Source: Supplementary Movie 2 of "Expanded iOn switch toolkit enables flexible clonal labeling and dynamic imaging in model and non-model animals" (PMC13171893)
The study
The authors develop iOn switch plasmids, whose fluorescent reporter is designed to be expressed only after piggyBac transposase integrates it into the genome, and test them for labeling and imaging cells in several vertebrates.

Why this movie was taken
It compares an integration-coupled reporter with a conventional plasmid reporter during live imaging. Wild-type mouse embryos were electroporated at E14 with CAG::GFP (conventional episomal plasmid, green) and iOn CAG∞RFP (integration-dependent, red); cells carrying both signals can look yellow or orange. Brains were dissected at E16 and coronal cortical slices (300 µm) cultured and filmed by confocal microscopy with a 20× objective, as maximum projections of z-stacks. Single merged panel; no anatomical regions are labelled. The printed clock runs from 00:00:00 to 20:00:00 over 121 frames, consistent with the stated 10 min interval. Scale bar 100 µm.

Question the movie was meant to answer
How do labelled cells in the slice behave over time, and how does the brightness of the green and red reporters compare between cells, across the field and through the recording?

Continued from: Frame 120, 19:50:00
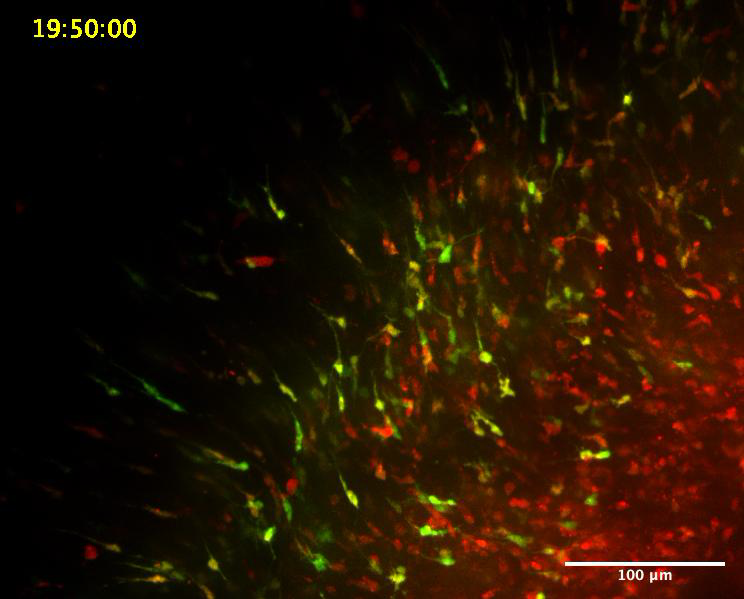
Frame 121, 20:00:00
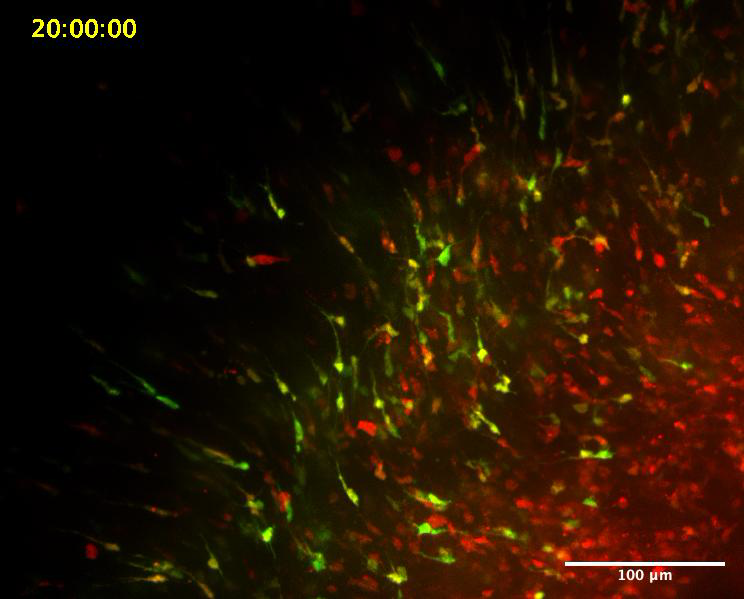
Over the last ten minutes the RFP-rich cells again outpace the neurons. One that overlapped a GFP-bearing spindle in mid-band draws in its extensions and shifts about 10 µm clear of it, leaving the spindle intact, so these were separate cells. Another moves roughly 10 µm beside a GFP-rich spindle near the margin, and the glider there changes from a block to a tapered body with little travel. Such rapid reshaping still fits microglia or fast-moving electroporated cells, and their identity stays open.

The neurons mostly wait. The outer of the two bright neurons keeps its long outward process while its soma moves only 2-3 µm, so no nuclear pull is captured; its branched follower compacts.

RFP-rich cells now make up about 85% of detectable cells toward the probable ventricle and 63% in mid-band, while GFP-rich and co-labelled cells intermix farther out. At the start these shares were about 59% and 19%, so much of the pattern arose during filming. GFP-bearing neurons leaving outward while RFP-rich cells remain or appear behind them would produce it, and episome dilution in cycling progenitors could explain why later cells carry less GFP. No division was followed, so uptake and integration differences could contribute.

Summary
Radial glia at the ventricle produce neurons that pass through an exploratory multipolar stage, become bipolar and migrate toward the pia. At 00:00 the labelled cells form a dense band, many of them short and irregular. By 08:50, and more so by 13:30-20:00, radial spindles with long outward processes are common and cells spread thinly past the original margin. From 09:50 to 20:00 the outer edge of the GFP-bearing population advances about 70 µm, while a probable degenerating remnant shifts only about 12 µm from 08:50, so tissue drift alone does not explain the spread. Individual neurons extend a process, pull the soma forward and pause (about 03:40-04:10, 09:20-10:30). Polarity is reversible: one bright cell withdraws its process by 13:50, branches, then repolarises by 15:40. Some RFP-rich cells glide much faster, tangentially (13:30, 16:10-16:50) or radially out and back (16:50-18:50).

Reporter balance shifts slowly but strongly. RFP-rich cells rise from about a third to 58% of detectable cells between 00:00 and 20:00, while GFP-rich cells fall from 29% to 10%. Single intervals often show little change.

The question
The movie answers the behavioural part clearly and the comparison of reporters fairly well. Labelled cells polarise, migrate stepwise and reverse (08:50-20:00). GFP/RFP balance differs between neighbours throughout. The RFP-rich share rises from 59% to 85% near the probable ventricle and from 19% to 63% in mid-band. Mean RFP across the field nearly doubles; mean GFP hardly changes. The brightest GFP cells keep their intensity, and cells followed for a few hours change RFP/GFP by only about 1% per hour, so uniform GFP bleaching is unlikely to be the main cause. Instead, GFP-bearing cells decrease from about 113 to 42 in mid-band and increase from 53 to 115 farther out: they migrate away, and RFP-rich cells probably take their place. This fits episome loss in dividing progenitors alongside retained, accumulating integrated RFP. However, uptake, integration number, RFP maturation, focus and incoming cells could contribute. No lineage was followed through division, so dilution itself was not shown, and intensities come from a merged display.

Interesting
1. Fast RFP-rich cells cover 20-46 µm in under an hour, pause beside spindles and turn back (13:30, 16:50, 18:50). That far exceeds the 2-4 µm/h reported for multipolar neurons (PMC4231986). They may be microglia or macrophages carrying engulfed reporter, since electroporation increases activated cells of this kind in the cortex (PMC5998590), or fast migrating electroporated cells. The motion is fairly certain, the identity is not. Iba1 and lineage-marker staining after filming, or a microglial reporter mouse, would test this.

2. Polarity and soma movement are separable: cells hold a long outward process without advancing (15:50, 19:50), and some branch again. Nuclear pulling may need a separate trigger. I am moderately confident, since overlap in projection confuses some shapes. Centrosome and nuclear markers, imaged with acute myosin or dynein inhibition, would test it.

3. The shift toward RFP looks like a change of population more than of single cells: GFP-bearing neurons move outward and RFP-rich cells dominate behind (00:00 versus 20:00). Later-born neurons may inherit less episome but keep the integrated reporter. The pattern is fairly certain, the cause is not. Tracking single lineages through division, EdU and Sox2/Tbr2 staining, and blocked cell division would separate dilution from maturation or drift.

